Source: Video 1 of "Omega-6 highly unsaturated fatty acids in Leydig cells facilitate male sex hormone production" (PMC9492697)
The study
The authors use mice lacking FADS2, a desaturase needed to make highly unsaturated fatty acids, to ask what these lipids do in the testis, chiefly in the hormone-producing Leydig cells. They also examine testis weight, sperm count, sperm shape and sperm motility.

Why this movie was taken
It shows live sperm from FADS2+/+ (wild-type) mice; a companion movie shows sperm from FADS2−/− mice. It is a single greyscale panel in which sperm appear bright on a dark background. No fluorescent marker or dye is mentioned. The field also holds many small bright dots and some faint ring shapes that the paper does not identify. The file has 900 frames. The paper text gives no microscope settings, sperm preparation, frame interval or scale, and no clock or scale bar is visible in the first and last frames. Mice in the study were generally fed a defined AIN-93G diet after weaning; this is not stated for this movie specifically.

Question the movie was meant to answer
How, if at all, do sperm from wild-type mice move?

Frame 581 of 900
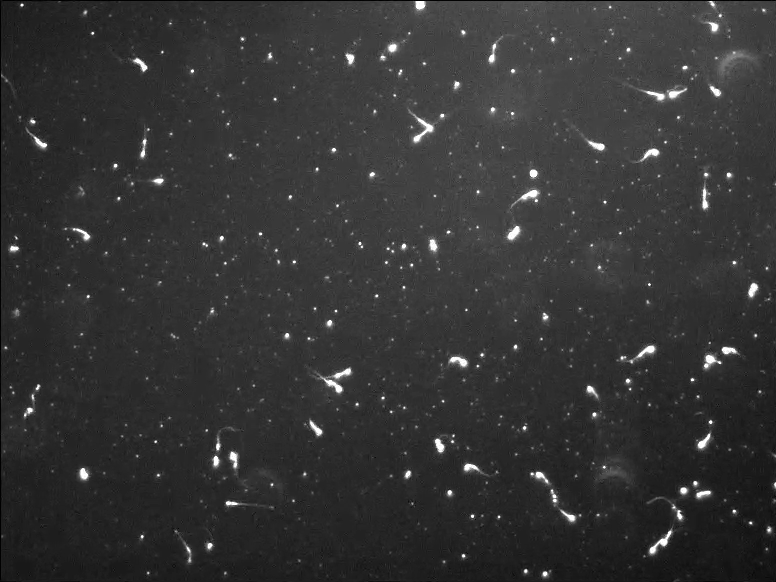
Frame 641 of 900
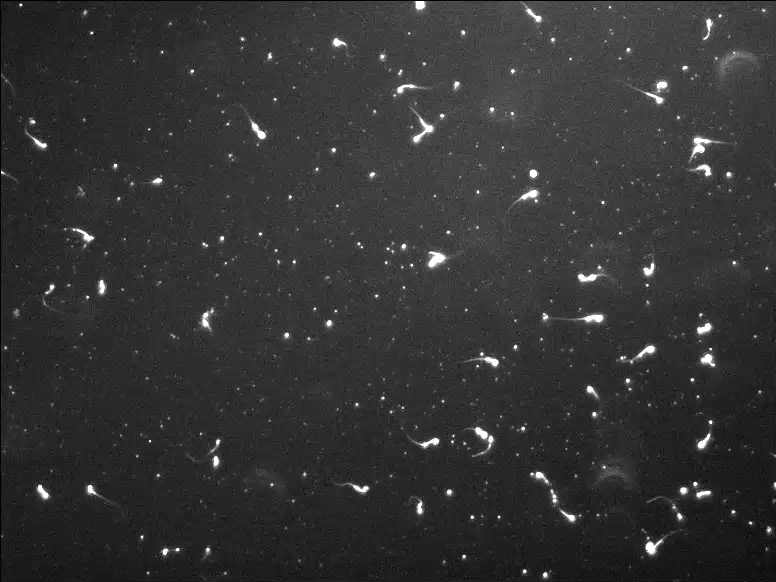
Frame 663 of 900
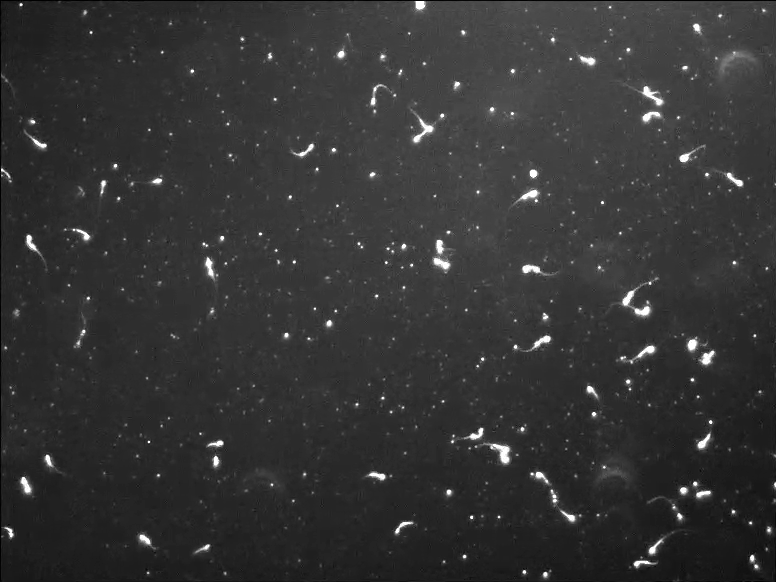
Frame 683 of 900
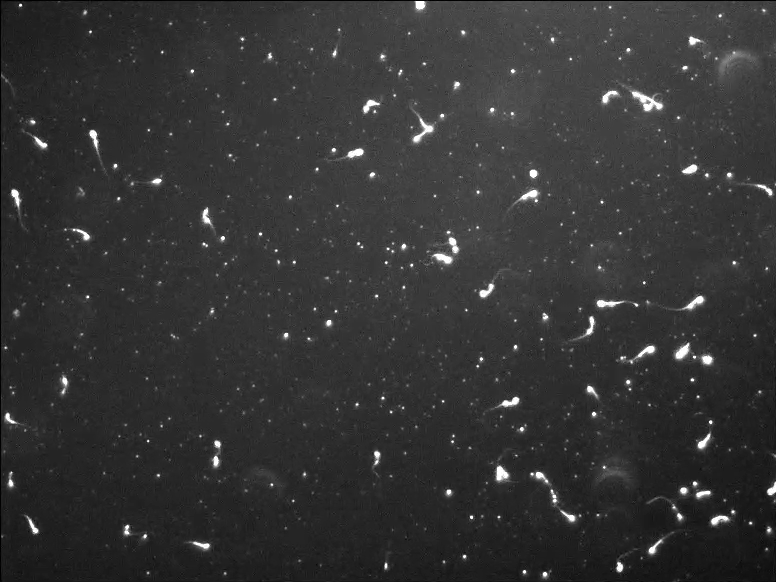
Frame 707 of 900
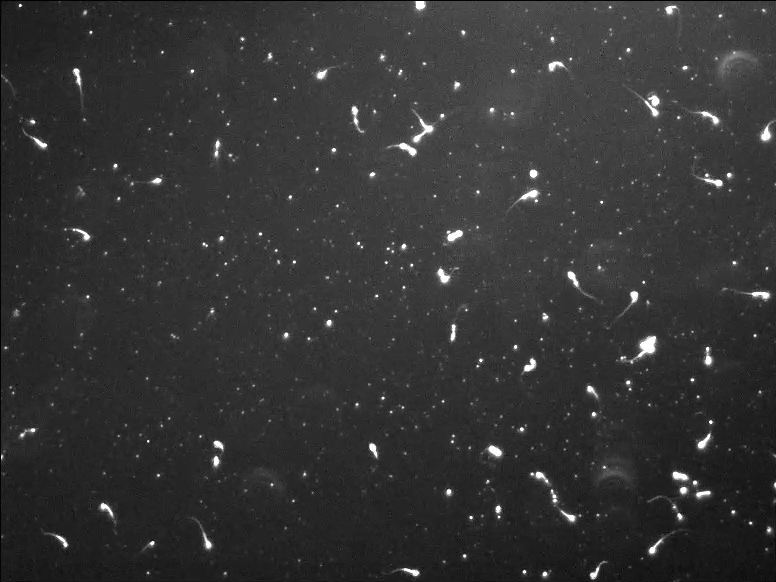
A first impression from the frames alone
A long-resting sperm with a coiled tail becomes active and partly uncoils. The frames show the pair almost unchanged for roughly the first half of the movie. By 616-663 the coiled member has turned, partly uncoiled and moved across its neighbour. The gap between the two bodies may already open slightly between about 437 and 514, and swimmers reach the pair around 323-334 and 514-539, well before the abrupt change. A coiled tail is usually read as a fixed defect or osmotic damage, so activity in such a cell is unexpected. Either the tail was live but trapped in its coil or stuck to the glass, or the axoneme restarted. Mechanical loosening by visitors is a guess.

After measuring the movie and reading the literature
One folded, resting sperm abruptly starts flexing
In a film of normal mouse sperm, one cell with its tail folded back changed only slowly for about two-thirds of the recording, then within one decoded frame began to flex and later moved across its neighbour; why it started is untested.

What cannot be tested comes first: the film has no scale or clock, does not resolve an attachment point, and carries no signal for viability, calcium or motor state. The cause of the event is therefore inference, and it rests on one cell.

The event itself is real. A sperm lies head to head with a straight neighbour, its tail bent sharply back in a hairpin rather than a closed coil. Its head hardly shifts in sampled frames up to 591. It was not perfectly frozen: heads are merged until about 330, and the hook matches its later shape only moderately early on (about 0.65-0.8), then 0.92 for 361-499 and 0.97-0.99 for 573-591. At the next decoded frame the match drops to 0.45. Full-rate frames show the same cell, not a newcomer. The step misses the compression keyframes, and the neighbour's tail and three resting controls stay unchanged.

The bend opens from roughly 30 to 120 degrees and refolds by 619 (hand-digitised), so it does not stay uncoiled. The head then moves across the neighbour. A swimmer overlaps the pair at 679-697. The cell left behind, probably the same one, rests until about 841 and starts again.

Visitors did not touch it at the first start: the nearest mover was about 40 px away and leaving. Yet one overlapped the hook at 541, others came within 11-29 px in the next 45 frames, and the second start has a swimmer closing at 18 px. Another attached sperm changed beat as a swimmer passed, though earlier contact did nothing. A delayed or flow effect remains open.

Counts limit the claim. It is 1 of 23 long-resident objects here, only about ten with visible tails, and 0 of 57 in the knockout movie, where almost nothing swims.

The paper's text, Supplementary Information and Supplementary Fig. 8 do not report it. Mouse sperm are known to attach and let go spontaneously (PMC4354980; PMC4440731), and hairpin sperm can be motile (PMC9941515). What is left as new is one wild-type hairpin sperm caught as it starts. The simplest account is a live, loosely stuck cell working itself partly free. True stop and restart of the motor is possible but unshown; high-speed imaging on non-stick surfaces with viability and calcium dyes would separate them.

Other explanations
1. Motor truly off, then restarted, about 20%. For: hook shape steady for 573-591; a second rest at about 727-841 then restart. Against: a stuck, stalled or very weakly beating tail looks the same, and identity in the second rest is inferred.
2. Mechanical or flow trigger by visitors, about 15%. For: a swimmer overlaps the hook tip at 541; movers come within 11 px at 549 and 20-29 px at 555-585 (sampled every 6 frames); a faint swimmer tail lies about 20-25 px from the hook tip at 587-589 (by eye); at the second start a swimmer is 18 px away and closing; another attached sperm changes beat at 713-715 as a swimmer passes. Against: no response to overlap at 319-325 nor for about 25 decoded frames after 541; at 591 the nearest mover is 39.8 px away and leaving; contact at 175-187 did not change the other attached sperm. The distance test ignores faint tails and dropped overlapping objects, so contact was judged by eye. Too few events for statistics.
3. Passive displacement or replacement at first onset, about 3%. Against: full-rate frames.
4. Drift, focus or codec artefact, about 1%. Against: step is off keyframe; controls unchanged.
5. Osmotic coil relaxing, about 3%. Against: it folds again by 619.

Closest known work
Nearest: PMC4354980 (opened, passages): mouse sperm reversibly attach to surfaces or other cells and spontaneously detach. Same: transient attachment and spontaneous release. Differs: the described cells keep beating and are not hairpins.
PMC9941515 (opened, passages): Odf4-/- hairpin sperm have an immotile midpiece, a motile principal piece and swim backward; 6.3% of wild-type sperm are hairpins; tails straighten on droplet loss. Same: a hairpin sperm can be live and motile. Differs: no rest-to-active switch in a single cell in the passages read.
PMC4440731 (opened, passages): mouse sperm adhere continuously or intermittently to glass by head or droplet; some break free and re-stick. Differs: hairpin and rest not described.
PMC10866541 (search abstract only): ultrasound makes immotile human sperm motile.
Left as new: one wild-type hairpin sperm caught at the moment it starts flexing.

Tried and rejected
Whole-ROI activity trace: dominated by passing swimmers; replaced by hook correlation. First drift correction failed on memory, redone. Hook-tip position saturated at the box edge; dropped. Swimmer tracking mixes residents and swimmers; unused. Direct contact at first onset: rejected by frames and distances; a delayed or flow effect is not. The other attached sperm as a second rest-to-active case: rejected, it already twitches before 711. Slow loosening as cause: 2 px widening is real but accompanies the neighbour's tail swing. No tool calls were left for further tests.

